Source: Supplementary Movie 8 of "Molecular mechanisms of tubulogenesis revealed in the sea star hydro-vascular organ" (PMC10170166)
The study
The authors use live imaging and perturbations in embryos and larvae of the sea star Patiria miniata to ask how the hydro-vascular organ forms. This organ begins as a left and a right epithelial tube arising from cells at the tip of the growing gut.

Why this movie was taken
It is the second of two independent recordings used to follow single cells of the tubes, from late gastrula towards early larva, with no perturbation described. Nuclei are labelled with H2B-GFP (white). Nuclei from the stalk (the part of the tube close to the gut) and from the left and right tubes were tracked by hand; coloured dots, numbers and lines are added tracks, one per tracked cell. The larva is in agarose at about 22 °C. Single panel, maximum projection of a spinning-disk z-stack (3 µm steps), one stack every 5 min. The image y axis is the anterior-posterior axis, the x axis left-right. Clock in hours:minutes, 00:00 to 33:10. Scale bar 50 µm.

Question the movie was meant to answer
How do individual tube cells move along the anterior-posterior and left-right axes over time, if at all?

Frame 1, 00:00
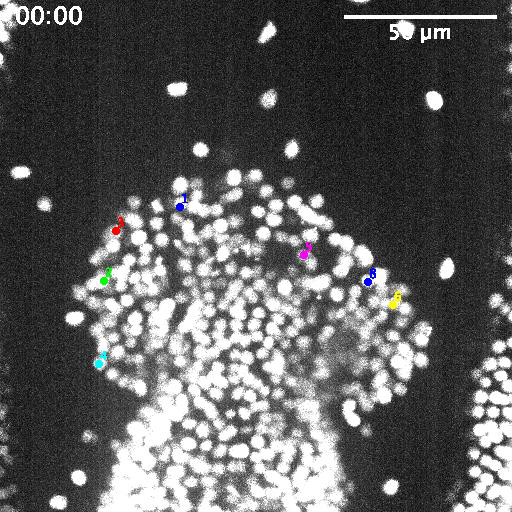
The hydro-vascular organ is at its earliest tubular stage, still a mesodermal epithelium capping the blind end of the gut (archenteron). In sea stars this cap bulges into left and right pouches, which lengthen into hollow tubes beside the gut. One of them, normally the left, opens to the outside through a dorsal pore, and the pair go on to form coeloms and the water vascular system.

H2B-GFP marks chromatin, so each spot is a nucleus, and cell borders and lumen can only be inferred. The densely packed gut leads up to a cap about 115 µm wide, whose two shoulders already project sideways and bend back toward the posterior, so outgrowth has begun. Sparser nuclei inside one shoulder suggest a cavity, though a projection cannot prove it. Isolated nuclei in the surrounding blastocoel are probably migratory mesenchyme, and the nuclei along the margins belong to ectoderm.

Eight marked nuclei are spread over the crown and both shoulders, with no track history yet; the one nearest the tip of a shoulder (7) is hard to tell from its bright neighbours. Their paths will show whether tube cells travel posteriorly together, exchange neighbours or stay near the stalk while division adds cells. Migration, proliferation and rearrangement could each lengthen a tube, and one frame cannot separate them.

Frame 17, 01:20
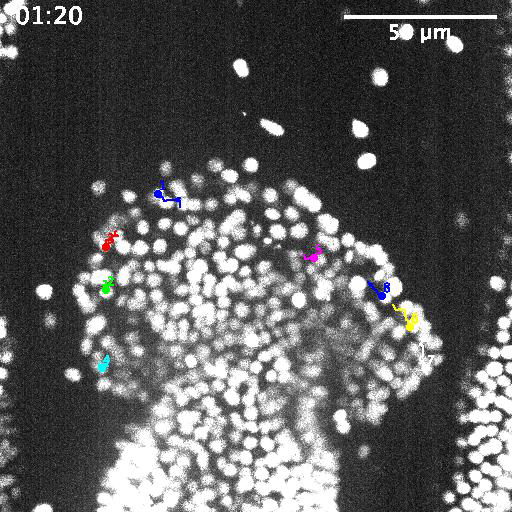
The tube epithelium is spreading outward from the midline, with the tracked cells moving slowly in largely local directions. On the shoulder carrying cell 8, that cell and its more lateral neighbour slide about 6–9 µm outward and posteriorly in 80 min, and the shoulder's edge bulges slightly further. On the opposite side, the crown cell (1) moves about 8 µm laterally and a little anteriorly and the upper shoulder cell about 6 µm outward and posteriorly, while the two lower cells shift only 2–3 µm. These opposed directions rule out simple drift of the larva.

Tracked cells keep their order, but spacing widens slightly between cell 8 and its neighbour and narrows between the upper cells of the other shoulder. This suggests a sheet deforming unevenly, probably by coordinated migration; intercalation or growth upstream could also contribute. Mesenchymal nuclei in the blastocoel are rearranged far more, as expected of unattached migratory cells. Small bright specks appearing within the cap may be fragments of a dying nucleus, though this is uncertain.

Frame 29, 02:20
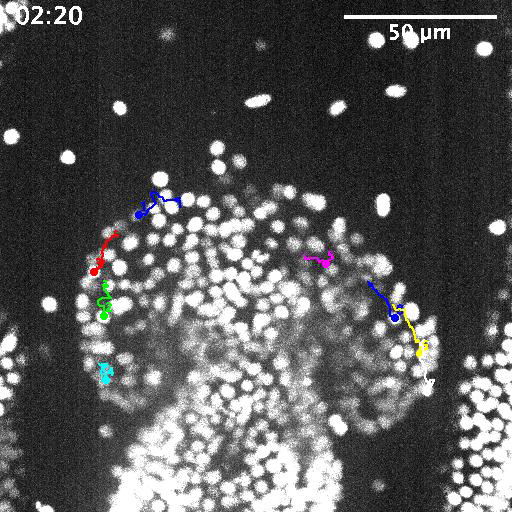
Both tubes are now carrying their walls posteriorly, with cells flowing from the crown over the shoulders toward the tips. On each flank the tracked cells travel about 8–9 µm in an hour, somewhat faster than before. Cell 1 reverses its earlier slight anterior shift and joins this flow, whereas cell 5, nearer the midline, moves only about 4 µm, mostly laterally. Cell 7 moves posteriorly near the opposite tip. The cap barely widens, so movement is along the wall rather than ballooning outward.

Cells keep their order, which favours collective migration of an intact epithelium. Division also adds cells: just posterior to cell 1 a nucleus condenses into a plate and at 01:45 splits into two plates about 9 µm apart, which round up as daughters within the cap. The lowest cell on cell 1's side advances only about 4 µm, so the cell above closes on it to about 21 µm. The wall there is probably compressing or rearranging, or curving out of the projection plane.

Three nuclei now stand clear of the crown. They are probably mesenchyme detaching, as happens at the archenteron tip through gastrulation in another sea star (PMC8427176), though they could be passing cells.

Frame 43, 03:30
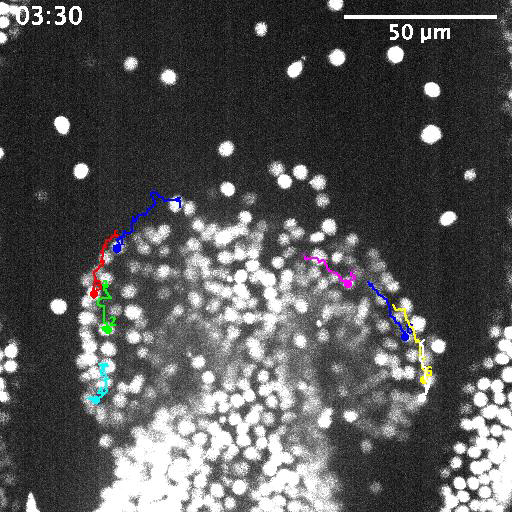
The wall of both tubes keeps streaming posteriorly, and cells nearer the midline have now been drawn in. Cell 1 travels about 13 µm in 70 min, with its largest step soon after 02:30, and cell 5 moves about 10 µm, now posteriorly as well as laterally. Most flank cells advance about 5–9 µm, with cell 2 the slowest. The cap does not widen, while its tips reach only a few micrometres further back, so wall cells are being redistributed along the tube.

The flow is uneven. Cell 1 closes on the cell ahead from about 24 to 16 µm. On the opposite tube, cell 6 nears cell 7 (12 to 6 µm) as cell 7 turns slightly medially, perhaps rounding the tip. The lowest cell on cell 1's flank has pulled ahead again, so the compression suspected there was temporary.

The midline crown looks sparser and lower, consistent with cells leaving for the flanks. More nuclei stand free anterior to it; they may be ingressing mesenchyme, though their origin is untracked.

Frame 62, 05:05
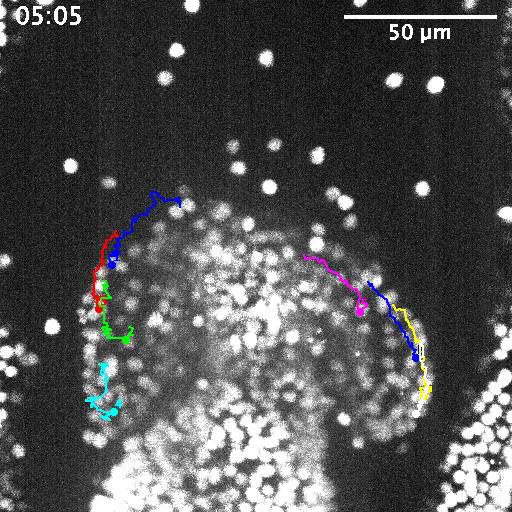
The tube walls keep moving posteriorly but more slowly, and on cell 1's flank some cells now turn inward. Cell 1 and the cell ahead advance only about 5 µm in 95 min. From about 04:20, cell 2 slides 6–7 µm toward the midline, and the lowest tracked cell moves medially too, with some backtracking. Their neighbours do not shift equally, so whole-larva drift is unlikely. These cells are probably passing around the tube's circumference as they near its posterior end, although slight rolling of the tube or local intercalation could look the same in projection.

On the opposite tube, cell 5 travels about 10 µm, swapping its diagonal path for a posterior one near 04:20. The shoulder cell behind cell 6 closes on it from about 15 to 12 µm, while cell 7 moves ahead of cell 6, so their earlier approach has partly reversed. Order along this flank persists, still favouring collective flow with local changes in spacing. The midline crown continues to thin.

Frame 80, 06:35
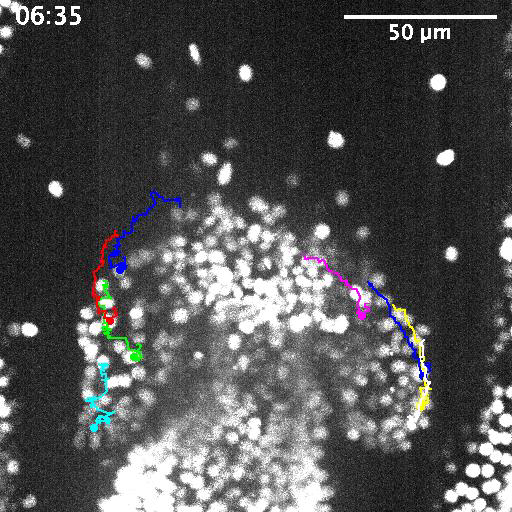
The tubes keep carrying wall cells posteriorly, but the flow is now strongest along the flanks and weakest near the crown. On one side the shoulder cell moves about 6 µm and the two ahead 5 and 3 µm, tightening their spacing toward the tip. Cell 5 nearly stalls, so the gap to the next tracked cell widens from about 24 to 28 µm. It may have reached the stalk-tube junction, or be moving in depth.

On the opposite tube, cell 2 and the cell behind it move 5–6 µm posteriorly and medially, while cell 1 manages about 3 µm. The lowest cell ends about 8 µm away, posterior and lateral, after a late outward swing. This weakens the idea of steady circumferential travel there and suggests local rearrangement.

Between the tubes, a compact cluster of small bright nuclei emerges by 05:50. It appears too quickly to be made by division, so a separate sheet is probably coming into the imaged depth. The likeliest candidate is ectoderm of the future mouth: in another sea star the oesophagus bends to meet a depression of the oral surface, the oral cavity (PMC8427176). The gut tip bending into view is the alternative.

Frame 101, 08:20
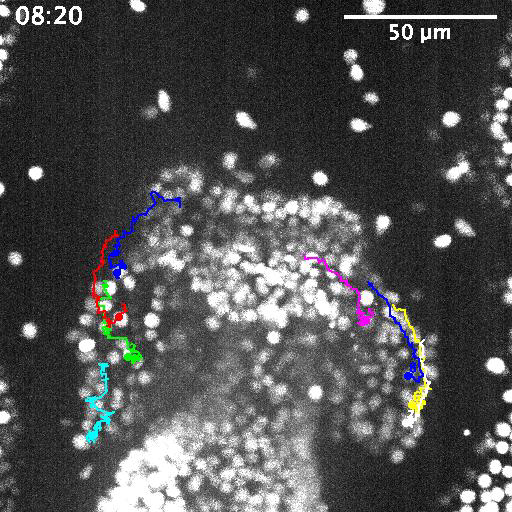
Posterior flow along the tube walls has nearly stopped, and the most visible change is at the crown. Over 105 min cells 1, 5 and 7 and the lowest cell on cell 1's flank each gain only about 2–3 µm. The cell ahead of cell 1 backtracks anteriorly before partly returning, while the shoulder cell on the opposite flank slides about 4–5 µm medially. That looks like movement around the tube or local neighbour exchange rather than transport toward the tip, and the tips gain at most a few micrometres.

At the crown, an arched row of nuclei about 45 µm wide emerges gradually from about 07:30. By 08:20 it stands anterior to the compact cluster, with dimmer, sparser tissue between. Its nuclei do not come from tracked tube wall, and the tubes below do not inflate, so tube lumen filling is an unlikely cause. The row and cluster more probably belong to oral ectoderm beginning to sink in as the mouth depression, with its anterior edge turning into profile. Tilting of the larva could expose the same edge, and nothing here marks ectoderm.

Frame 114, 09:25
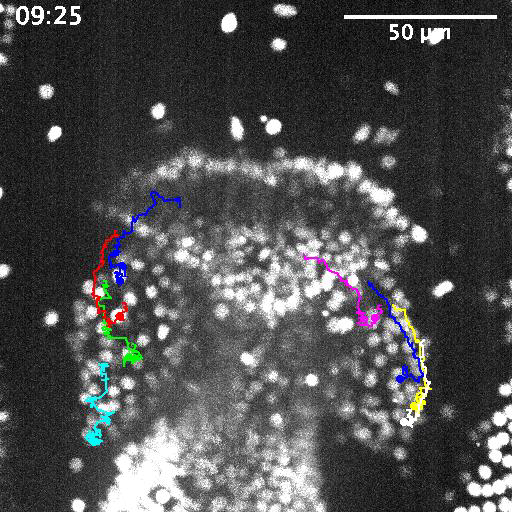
The tissue anterior to the tubes is opening into a broad depression, probably the future mouth, while the tube walls stay almost still. The arched row of nuclei rises about 13 µm, slowly until 08:50 and faster over the next 25 min before slowing. It also grows from about 45 to 85 µm across, and its irregular band of nuclei resolves into a mostly single row running down to one shoulder and fading toward the other. The dim zone between this row and the central cluster nearly doubles, to about 20 µm.

Tracked cells move at most about 3 µm and mostly jitter, so neither drift nor rotation of the whole larva explains the rise. Nor do the tubes widen with it, which argues against pressure in their lumen. The row probably marks the anterior lip of the oral ectoderm as the sheet bends inward, seen in profile as one layer, and the loosening cluster its floor seen face-on. Cell shape change, spreading and new cells entering the imaged depth could each widen the lip. No marker separates ectoderm from gut or tube, so the identity rests on position and form.

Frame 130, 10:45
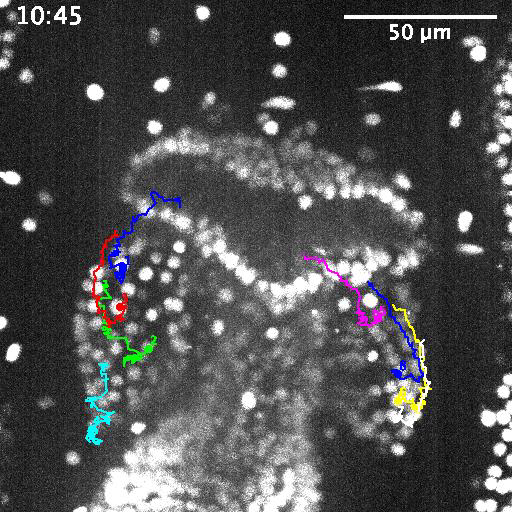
The oral depression now resolves into a broad, continuous epithelial rim around a nucleus-poor space. From about 09:40 the central cluster gives way to a V-shaped single row of nuclei, clearing first on cell 1's side and by about 10:20 toward cell 5. The space reaches roughly 95 µm wide and 33 µm deep. The row is probably the posterior lip of the mouth, formed as its floor sinks out of the imaged depth and the edge turns into profile. The anterior lip rises about 6 µm on cell 1's side but falls about 7 µm on the other and looks several nuclei thick there. The dense gut edge also recedes about 10 µm, so tilting probably contributes.

The tubes gain almost no length, but their walls are not quiet. Just medial to cells 2 and 3 a tube nucleus forms a plate at 09:20, and by 09:35 two plates stand about 9 µm apart, so division is adding cells. Cell 6 shifts about 5 µm medially, cell 2 makes an 8 µm medial-anterior excursion around 10:05–10:20, and cell 4 has begun to move anteriorly, by about 5 µm. These mixed moves suggest local rearrangement.

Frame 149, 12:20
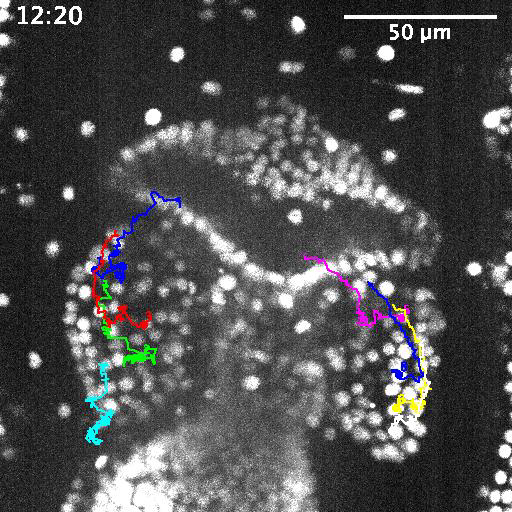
The oral depression is widening while the tubes broaden instead of lengthening. The space between its lips grows steadily from about 99 to 109 µm with little change in depth, and the outer walls of both tubes bulge laterally by about 4–6 µm while their tips gain only 2–3 µm. Lumen filling could broaden the tubes; cell division and wall tilting could contribute to both changes. One compact, bar-like nucleus in the anterior lip at 12:05 is probably a metaphase plate, so the oral epithelium is also adding cells, but one plate cannot give a rate.

Above cell 5's side, the anterior lip resolves into a field of separate, closely packed nuclei up to 30 µm deep. That suggests an epithelial sheet seen obliquely, probably the ectoderm of the future oral hood, so its apparent thickness need not mean stratification.

Tracked cells move individually: cell 5 shifts about 8 µm laterally by 11:30, the cell ahead of cell 1 goes about 10 µm medially and posteriorly, and cell 1 swings outward up to 8 µm. The lowest cell keeps backtracking anteriorly and moves medially. Such mixed directions favour local rearrangement or movement around the tube over continued posterior flow.

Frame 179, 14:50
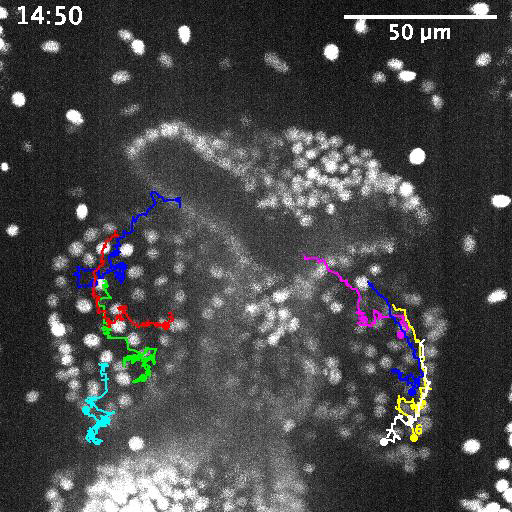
The tube walls are remodelling again, with posterior flow returning on cell 5's tube. There, cell 6 advances about 11 µm, and cell 5, cell 7 and the shoulder cell each move about 6–7 µm. The tip gains only about 4 µm, so cells are again being redistributed along the wall, and the stall at 08:20 was a pause. Two divisions add cells in this same tube: separated plates about 10 µm apart near cell 6 at 12:35, and a plate medial to cell 7 that splits at 13:25.

On the other tube, travel is mostly sideways. Cell 3 slides about 7 µm medially, cell 4 about 8 µm laterally, cell 2 turns posteriorly, and cell 1 swings outward then returns inward about 8 µm after 13:35. The outer wall bulges another 5–6 µm and its nuclei spread apart, consistent with an epithelium stretching around a filling lumen, though cell thinning is unseen.

The oral depression stops broadening. Its V-shaped posterior lip dims from about 13:10, while a nuclear cluster, perhaps foregut wall, appears behind it by 14:25. Cell 5's tube also dims, so tissue is probably shifting in depth rather than being lost. The anterior nuclear field becomes a compact patch of separate nuclei, probably oral-hood ectoderm seen face-on.

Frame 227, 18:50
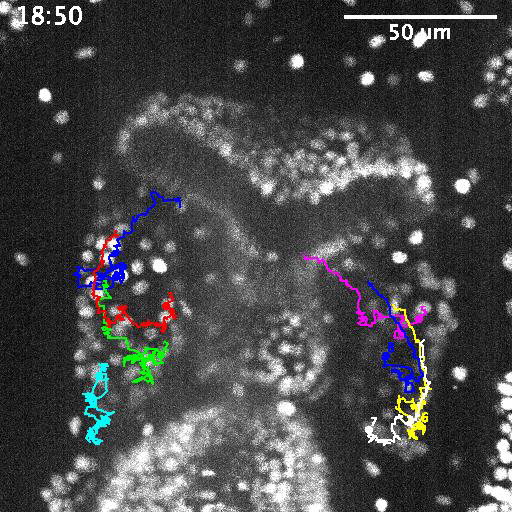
The tracked tube cells have stopped flowing posteriorly, and many now move anteriorly without the tubes visibly extending. On cell 5's tube the shoulder cell goes about 14 µm anteriorly and medially and cell 5 about 8 µm anteriorly and laterally, mostly after 17:30. Cell 7 curves inward around the tip while cell 6 edges a few micrometres anteriorly. On the other tube, cell 3 turns anteriorly after 16:10, cell 2 follows, and cell 4 covers about 11 µm, bringing it back almost to the level where it began. Cell 1 barely shifts. The renewed flow at 14:50 was therefore transient, and cells probably now rearrange or circulate within a formed wall.

Cell 1's tube narrows by about 8 µm as the other shifts outward, so slow rolling of the larva may contribute.

Between the tubes, nuclei condense into an oval ring just in front of the gut's rounding edge, while the oral space deepens on cell 5's side behind a sharp nuclear row. This funnel leading toward the gut fits a developing mouth and foregut.

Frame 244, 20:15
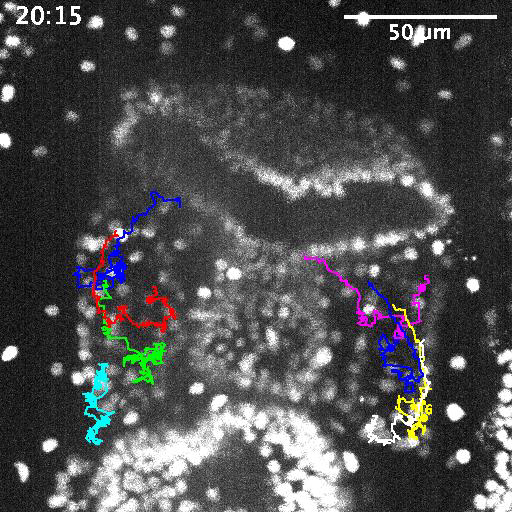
The foregut region between the tubes is coming into view as one broad epithelial compartment, while the tube cells continue rearranging without extending the tubes. The oval ring is absorbed into a wider outline by 19:30, and closely packed nuclei resolve inside it by 20:00, doubling the field from about 23 to 47 µm. That is too fast for division alone. With the gut edge brightening and cell 5's outer tube wall dimming, it suggests tissue shifting in depth and exposing a sheet face-on. The ring was therefore probably only part of this wall, not an opening. The narrow dark gap before the gut may mark the future oesophagus-stomach boundary.

The crown space now has a sharply defined row of nuclei along both edges on cell 5's side, and its corner there moves about 7 µm laterally.

On that tube, cell 5 moves another 8 µm anteriorly and the shoulder cell about 5 µm. On the other, cell 3 turns laterally about 5 µm after 19:45, while cells 1 and 2 mostly jitter. Such unequal paths favour local rearrangement, though tilting may contribute.

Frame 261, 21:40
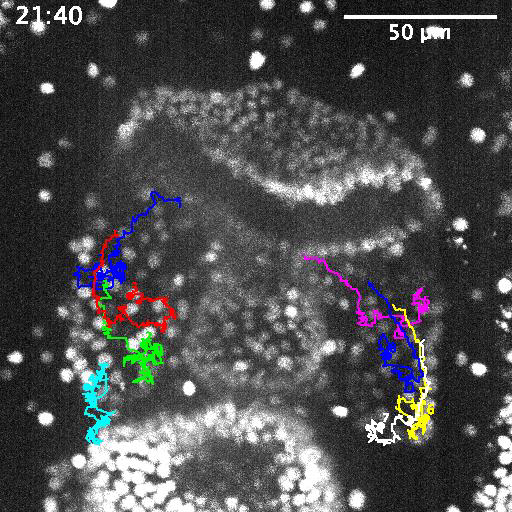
The larva's tubes hold their length while several of their cells change place. On cell 1's tube, cell 3 slides about another 7 µm laterally, in an early step and again after 21:10, and cell 2 also moves about 5 µm laterally by 21:30. On the other tube, cell 5 turns back and travels about 6 µm posteriorly, undoing much of its recent anterior excursion, while cell 7 mostly jitters. The tips stay put. Two neighbours moving the same way could reflect movement around the tube or a small roll of the larva, but cell 1's mixed path and cell 5's reversal show that it is not simple drift.

The surrounding epithelia are shifting in depth. Foregut nuclei sharpen around 20:30–20:45, briefly outline a rounded compartment near 21:00–21:10, then fade, too fast and reversible to mean cell gain or loss. Nuclei brighten along cell 1's tube while cell 5's tube stays dim, so slow rolling or tilting probably contributes.

Anterior to the oral space, a broad sheet of small, closely packed nuclei emerges, and the space narrows by a few micrometres on cell 5's side. This supports a wide epithelium around a forming mouth, although tilt alone could expose it. The gut behind now shows a thick nuclear wall around a nucleus-poor centre, probably the stomach lumen.

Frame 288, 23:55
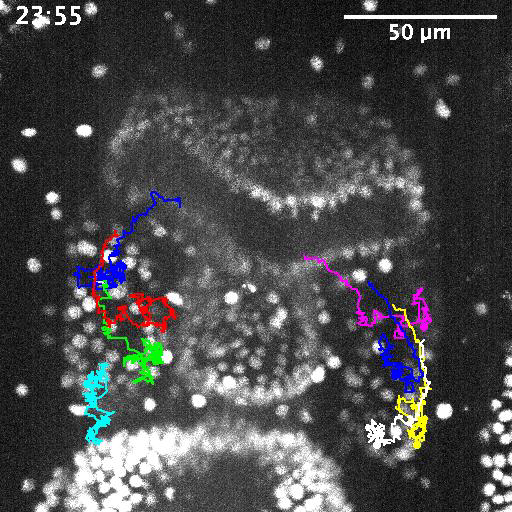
Cells of cell 5's tube are moving posteriorly together: cell 5 continues its return by about 6 µm, the shoulder cell goes about 7 µm, partly reversing their earlier anterior travel, and cells 6 and 7 move back with them. The tip lengthens by only about 5 µm and now shows a rounded outline of nuclei. On the other tube, cell 3 slides about 6 µm posteriorly and medially, mostly before 23:00, and cell 2 drifts about 4 µm back toward the midline, while cell 1 jitters. The gut edge also recedes about 6 µm, so posterior tissue displacement may carry some of this movement.

The foregut becomes a distinct rounded compartment. Its nuclei cluster briefly around 22:25, then a curved posterior wall emerges from 22:50 and sharpens by 23:55, separated from the stomach by a clear gap. This strengthens the idea of a foregut–stomach constriction, but movement in depth could expose it too. Large bright nuclei at its margin may be mesenchyme settling on the wall. Some could be future foregut muscle, which in sea urchins comes from coelomic-pouch cells that extend over the oesophagus (PMC4175510), but nothing here marks their fate. The mouth-side sheet dims, probably through tilting.

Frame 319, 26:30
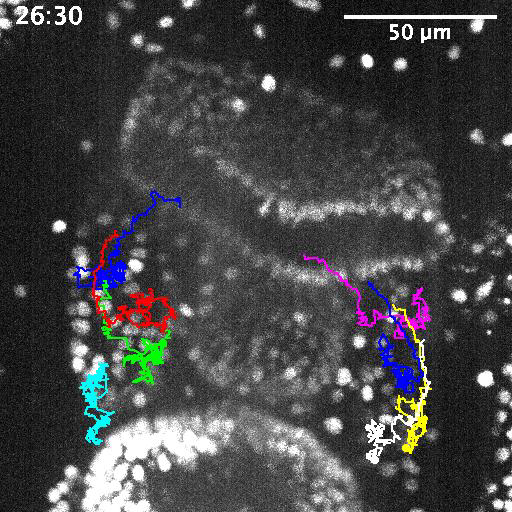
The tubes still gain little length, while a few cells continue to change position within their walls. On cell 1's tube, cell 2 moves about 7–8 µm anteriorly and slightly medially, mostly after 25:10, while cells 1 and 4 jitter. On cell 5's tube, cell 7 shifts about 4 µm posteriorly and cell 6 about 3 µm inward around the tip. Such unequal paths favour local rearrangement over collective flow.

Cell 1's outer tube wall now resolves into an evenly spaced single file of nuclei, with a sparser inner row beside it. This fits a one-cell-thick epithelium around a lumen, probably exposed by slight tilting.

The mouth-side wall straightens, and the cavity's corner on cell 5's side extends about 8 µm laterally between sharp nuclear rows, supporting a widening oral cavity. Foregut nuclei stay resolved until about 25:10, then fade, most likely through movement in depth. The stomach front becomes more domed and its lumen looks broader, perhaps through filling, although tilt could contribute.

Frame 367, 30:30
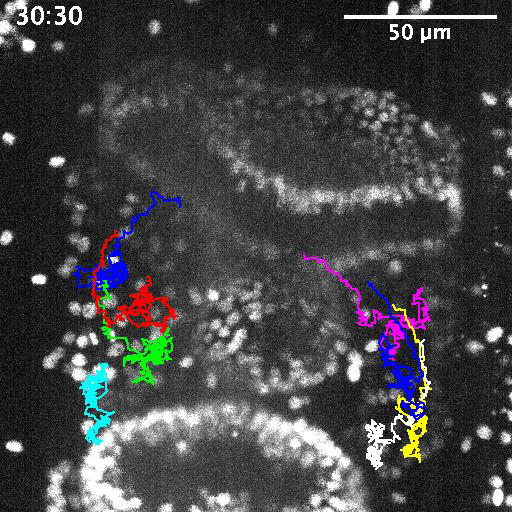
Cell 5's tube carries its more anterior wall cells posteriorly again without lengthening. Cell 5 first crosses about 8 µm medially, leaving its lateral loop by about 27:10, and after 29:25 runs roughly 8 µm posteriorly; the shoulder cell advances about 10–12 µm. Cells 6 and 7 gain only 2–3 µm and the tip stays put, so spacing tightens toward the tip. On the other tube cells 1 and 2 mostly jitter and cell 3 edges about 3–4 µm anteriorly, so sustained redistribution is one-sided.

That other tube is nevertheless adding a cell. Between cells 2 and 4 a large nucleus condenses from about 29:55, forms a plate by 30:15 and reaches late anaphase at 30:30, its two plates well apart across the tube.

The foregut wall comes into view as a disc of closely packed nuclei about 48 µm wide, clearest at 28:30. It then opens into a nucleus-poor area on cell 5's side, bounded posteriorly by a curved wall. This probably means the imaged depth passes from wall into lumen, not that cells are lost. The mouth-side sheet agrees: its resolved nuclei shift from cell 1's side to cell 5's, favouring slow larval rolling, which could contribute to the tube movements. The stomach wall now forms a thinner, more even arch around its lumen.

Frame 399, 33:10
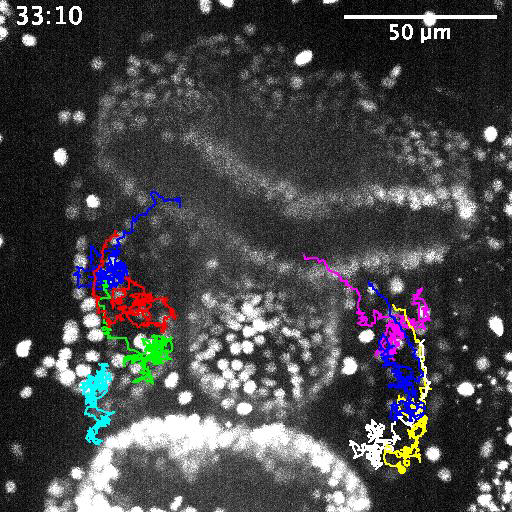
The larva ends the recording with its tubes no longer lengthening appreciably, while their cells keep changing position locally. Cell 6 swings about 6 µm medially by 32:00, then curves back to end roughly 6 µm further posterior, near its tip. Cells 5 and 7 also move about 5–7 µm medially by 31:50, and cell 5 then returns, so a small shift of the whole tube could contribute. On the other tube, cell 3 ranges several micrometres anteriorly and laterally, cell 1 makes a brief lateral and anterior excursion, and cell 4 moves several micrometres anteriorly and medially by 32:00 before partly returning, while cell 2 stays close to its place. Over the movie, sustained posterior flow was mainly an early behaviour, followed by uneven rearrangement.

The foregut fades until about 31:25, then fills with resolved nuclei as a rounded compartment about 48 µm wide, most likely its wall re-entering the imaged depth. That supports the earlier wall-to-lumen reading. Mouth-side nuclei now resolve toward both tubes, so reversible tilting fits better than the steady rolling suggested at 30:30. The oral cavity's posterior wall becomes traceable across both sides, just anterior to the foregut, consistent with successive mouth, foregut and stomach compartments, although no open connection is visible.

